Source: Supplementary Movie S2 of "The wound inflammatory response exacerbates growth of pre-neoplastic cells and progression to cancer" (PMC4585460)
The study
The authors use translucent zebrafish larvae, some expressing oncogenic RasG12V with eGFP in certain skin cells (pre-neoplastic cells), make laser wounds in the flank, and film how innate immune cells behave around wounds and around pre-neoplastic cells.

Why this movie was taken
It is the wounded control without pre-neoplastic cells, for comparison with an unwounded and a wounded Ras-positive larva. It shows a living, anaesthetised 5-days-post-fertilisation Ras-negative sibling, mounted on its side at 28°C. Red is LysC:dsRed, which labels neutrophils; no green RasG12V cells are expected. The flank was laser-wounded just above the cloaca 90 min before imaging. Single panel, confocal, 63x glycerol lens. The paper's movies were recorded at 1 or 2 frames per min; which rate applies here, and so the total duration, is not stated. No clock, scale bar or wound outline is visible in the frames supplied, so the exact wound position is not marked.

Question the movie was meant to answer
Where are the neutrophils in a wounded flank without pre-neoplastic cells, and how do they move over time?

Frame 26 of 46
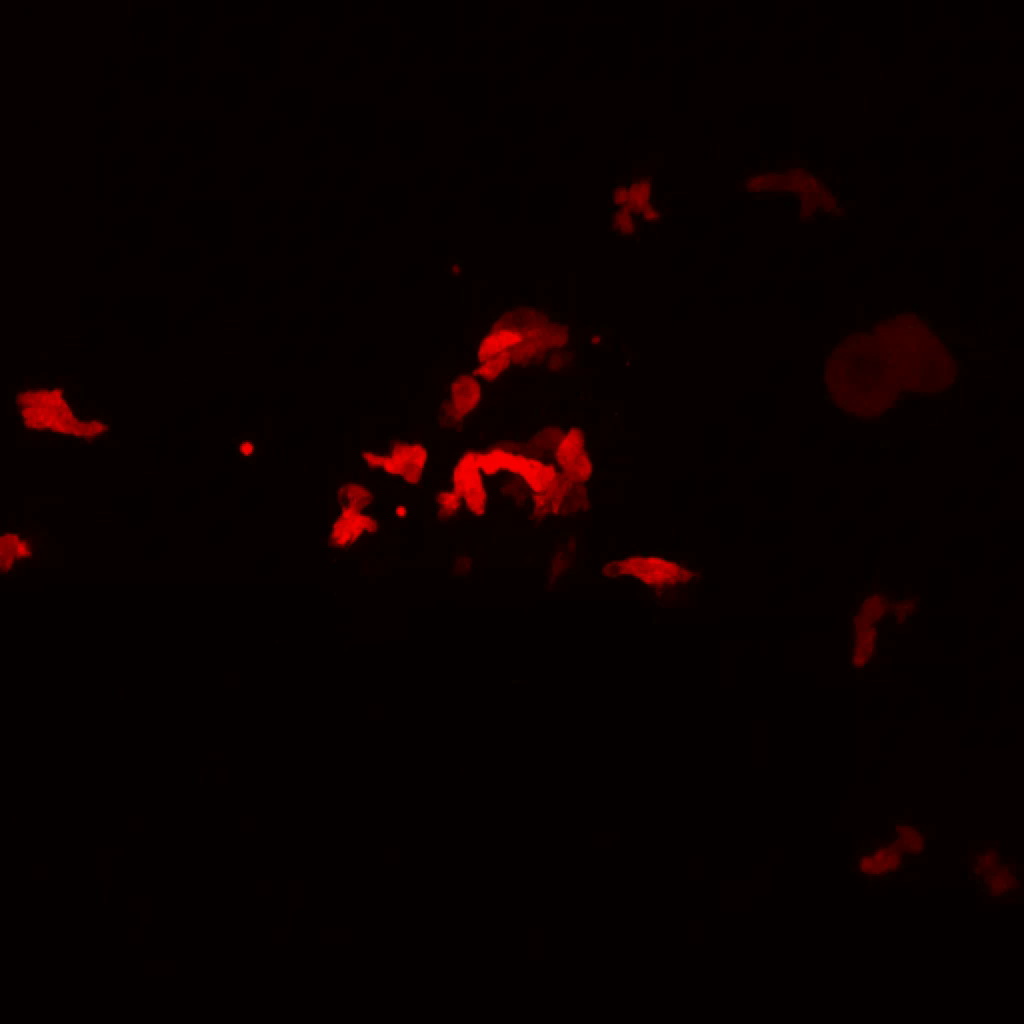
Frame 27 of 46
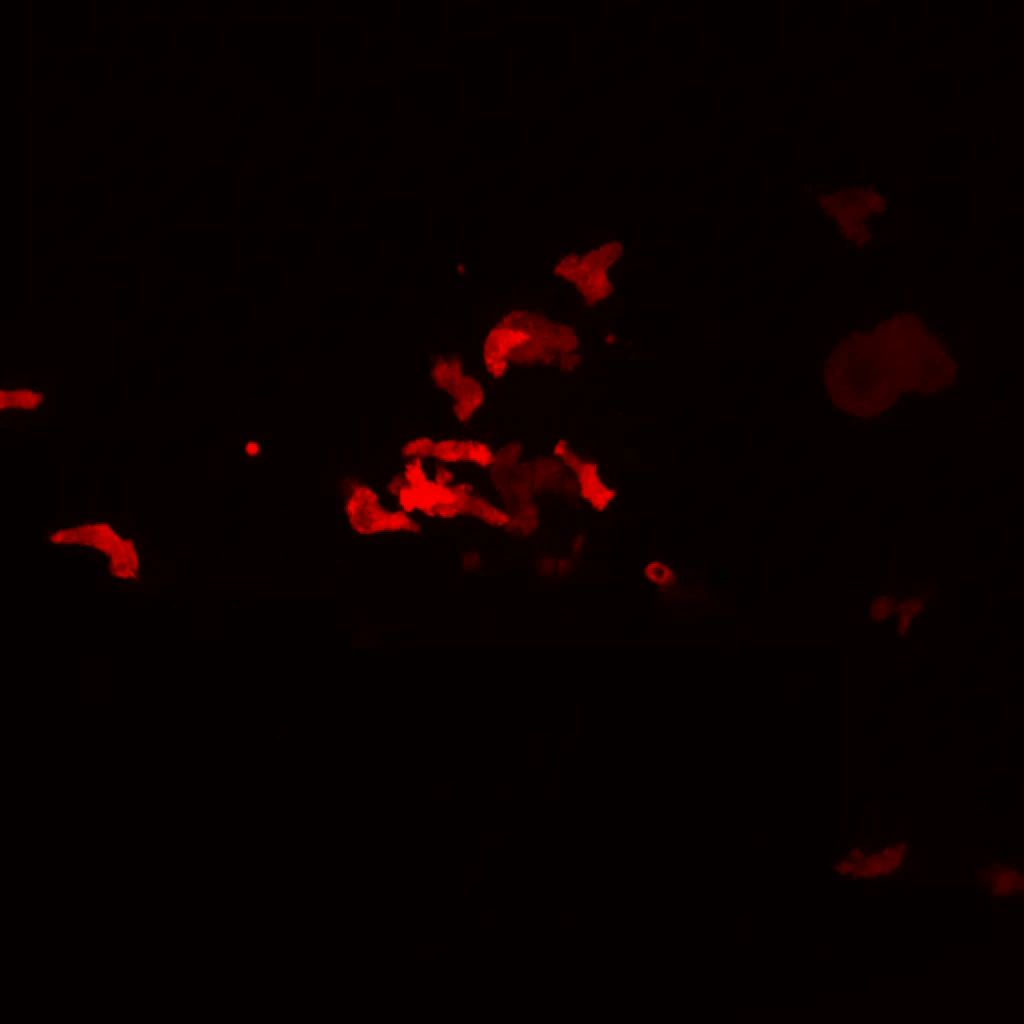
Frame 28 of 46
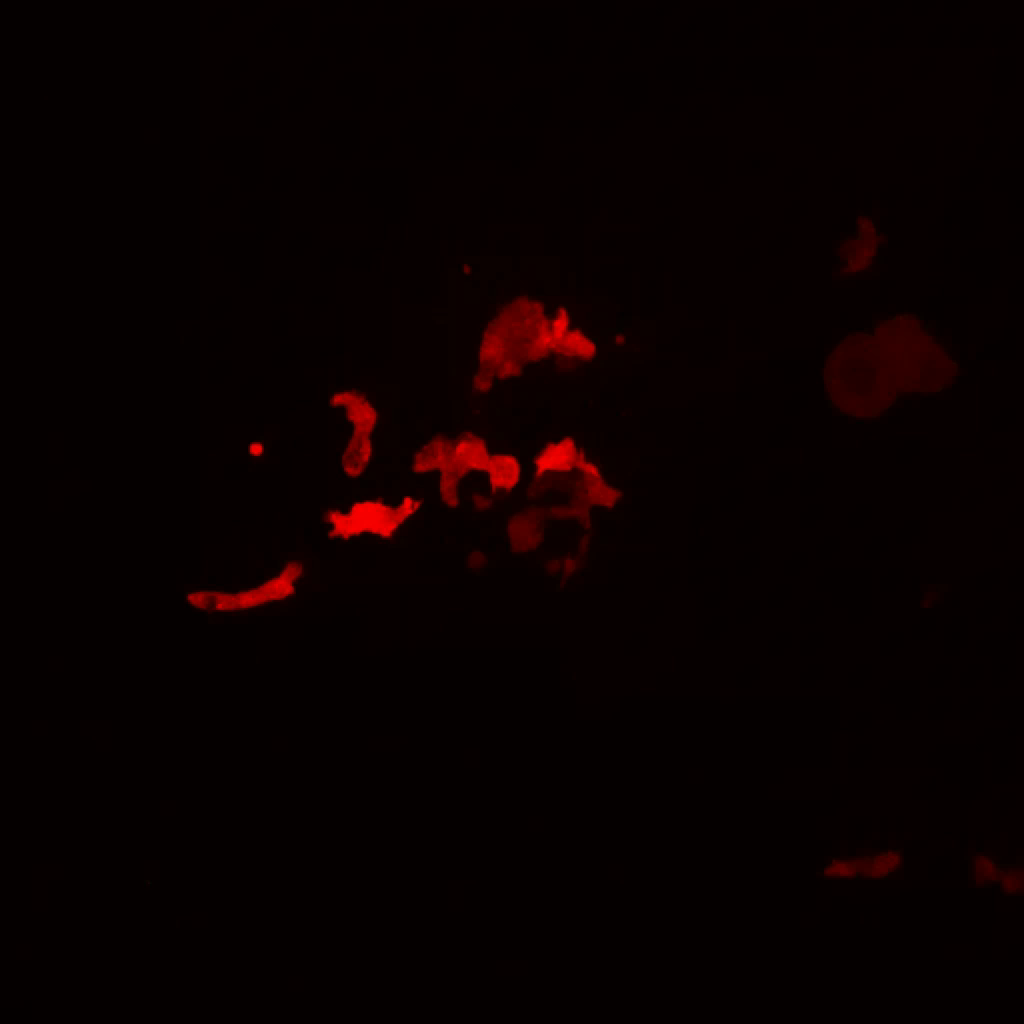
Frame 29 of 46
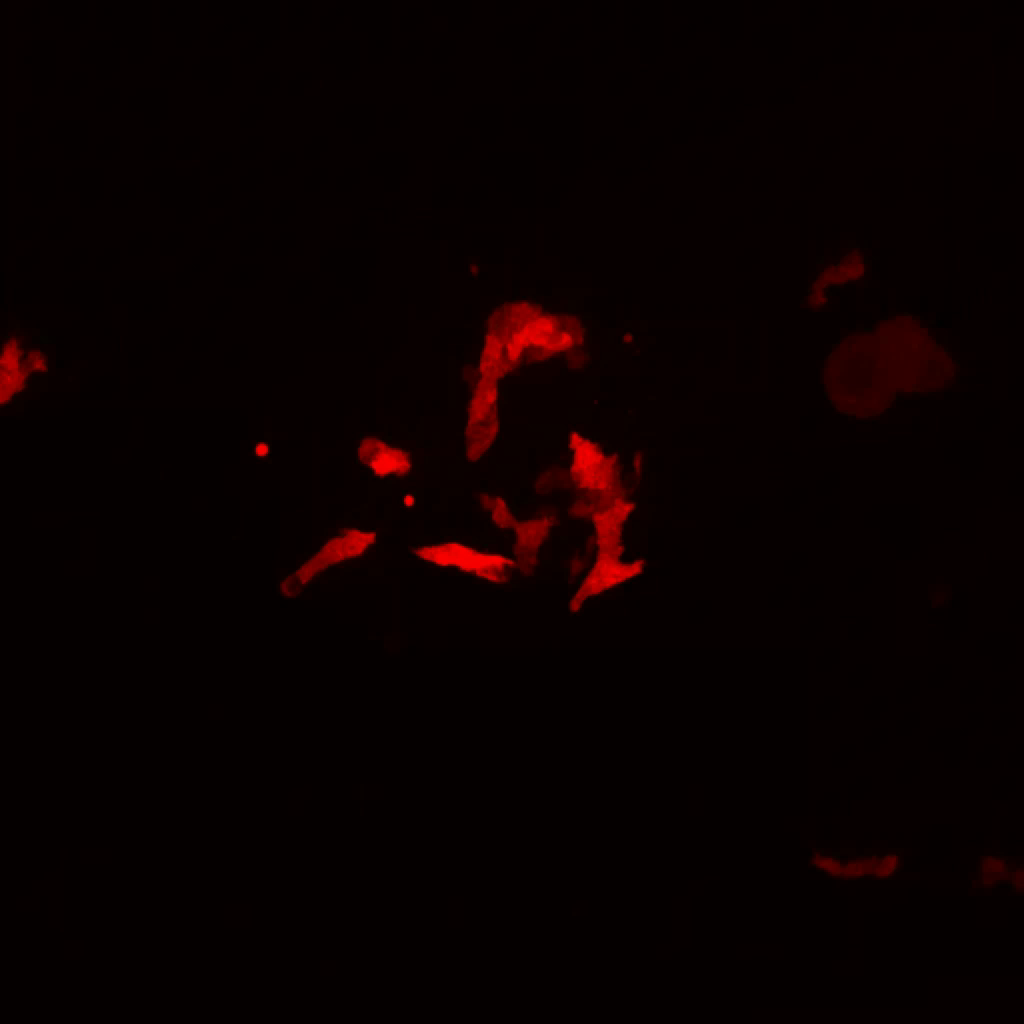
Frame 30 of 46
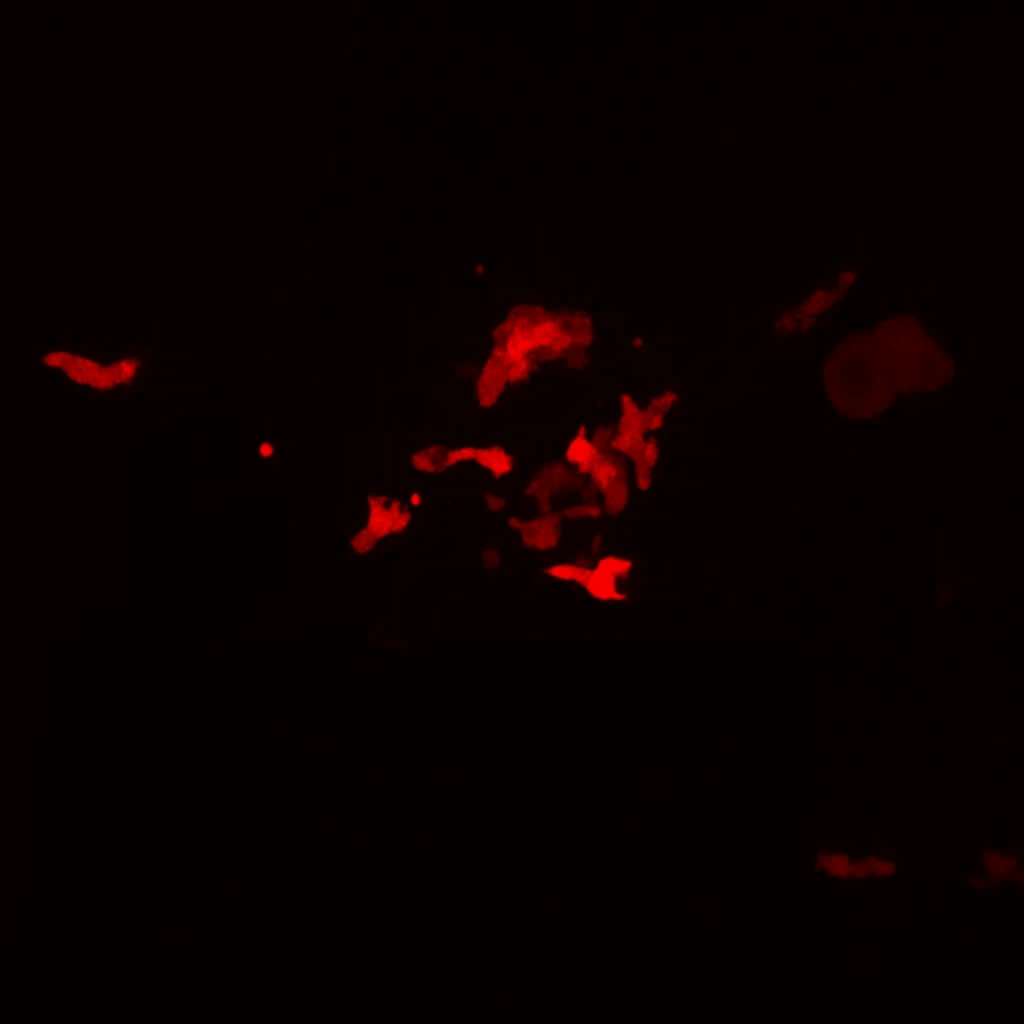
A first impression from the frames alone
Two neutrophils vanish at one spot in succession, and cells surface farther along the same line: a possible hidden corridor or vessel. Seen: the first spindle shrinks to a ring and disappears at the lower edge (frames 26-28). A second bright forked cell shrinks to spots at nearly the same place (30-31). A thin bright streak then appears at frame 33 almost exactly in line with that route and several body lengths on. Linking the second cell to the streak would require a jump longer than most crawling steps in this movie. Inference: the cells may enter a common tissue plane, perivascular path or vessel lumen, and the streak could be a cell carried by flow. The notes suspected a shared route, but repeated use, collinearity and the jump together make it stronger.

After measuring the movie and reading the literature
Vanishing neutrophils probably crawl out of focus
Two neutrophils leaving a zebrafish wound do fade out at nearly the same spot, but blurred halos, one faint intermediate trace and ordinary step lengths suggest that they crawled just outside the imaged depth, so there is no need to suppose a hidden vessel.

First, what cannot be tested: the movie has no depth series and no vessel or tissue label. That the cells left the imaged depth is therefore an inference, from two vanishing cells and one reappearance site in a single larva.

The first reader saw something real. A spindle-shaped neutrophil leaves the lower edge of the wound cluster, shrinks to a ring and is gone by frame 28. A forked cell follows, shrinks to two spots at frame 31 and disappears. A bright streak appears for frame 33 alone, and a spiky cell occupies that site in frames 42-46.

What the cells look like as they fade suggests focus. A dim halo, large for the bright core, accompanies them in 7 of 7 measured frames at a vanishing or reappearance, against 3 of 67 other bright objects. Only frames 27 and 31 are free of a dim neighbour. The spindle one frame before fading has an ordinary halo. The spiky cell drops out for frame 45 alone, peak 247 to 34 to 226, and returns in place while other cells stay bright.

The supposed jump also weakens. Frame 32 holds a faint streak between the frame-31 and frame-33 positions, above 228 of 228 blank windows and above the other 45 frames at that place. One cell moving steadily, blurred in the middle, fits. Its 131 px per frame, about 32 um (scale), is fast, beyond the pooled 95th percentile of 118 px, but two visible crawlers take steps of 117, 123 and 157 px. One more such step leaves the field.

Against this reading, the first cell leaves no haze in frame 28, so its onward path is unknown. The streak could be that cell, at only 46 px per frame, or another, since a dim cell already lay there.

Bright cells on the left and centre stop at a nearly straight lower limit. I infer that the curved flank crosses a stack limit along the body axis, which would align exits and re-entries without a vessel. A common crawling route is not excluded, but two cells are thin support. Carriage by blood is unlikely, not refuted.

S1 has one clear single-frame cell, S3 two ambiguous hits, S4 none. The paper does not discuss the event; its footprint map plots both sites and the gap, while its tracks do not follow the line. Vessel re-entry and non-vascular dispersal are known, as are one-frame dropouts in tracking. I score this low: real exits, probably interrupted by the limits of the imaged volume.

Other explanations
A. Shared tissue path without flow: about 12% as the main cause, compatible with depth loss. For: 2 of 2 cells used the same exit within four frames and headed right. Against: n=2; the line coincides with the lower visibility limit across the left and centre of the field. Untested: no tissue label.
B. Vessel entry and carriage by flow: about 5%. For: some wound neutrophils enter vessels (PMC3401556); 131 px is a fast step and the first cell's path is untraced. Against: f32 trace for 1 of 2 cells; 2 visible crawlers match the speed; flow would normally carry a cell far beyond 32 um in 30 s or more; the spiky cell stays for five frames. Untested: no vessel label.
C. Streak is the first cell or an unrelated cell: about 30% for identity, not exclusive with depth loss. The first cell could reach it at about 46 px per frame over six intervals; a dim cell was already at (952,594) in f32 (peak 17).
D. Death, codec or frame artefact: about 3%. Against: no debris, no duplicated frames, other cells unchanged at f45, f32 trace above 228 of 228 blank windows.

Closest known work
Nearest opened: PMC3758287 (passages). PhagoSight handles cells present at t-1, absent at t, present at t+1, and discards single-frame objects. Same: one-frame dropouts and one-frame objects. Differs: attributed to low intensity, not to stack limits.
PMC3401556 (passages): neutrophils leave larval wounds, some into fli1-labelled vessels, others dispersing outside the vasculature. Same: cells leaving a wound. Differs: vessel label and photoconversion.
PMC4585460 (passages and Figure 2): same larva; footprint contains both sites and the gap.
PMC9038224 and PMC3413999: abstracts only, not opened.
Left as new: nothing established; only an untested shared path in 2 cells.

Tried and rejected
Lateral drift (blob moves about 4 px in f28-33); repeated frames (0 in S2; 395 of 504 steps in S3 are duplicates, so unique frames were used); codec residue for f32 (above 228 of 228 blank windows and 45 of 45 other frames at that place); frame-wide focus jump at f45 (other cells unchanged). A search for the first cell's haze in f28 found none, which counts against a trace for that cell. Automatic links in the crowded patch include errors (164 px at f10), so speed rests on viewed isolated cells. In S3 most detector hits are fast cells in a crowd and were not counted. Three of 67 comparison objects also have a large halo; they may be merged neighbours, not checked individually. Speed in um/min is not given because the frame interval is unknown.

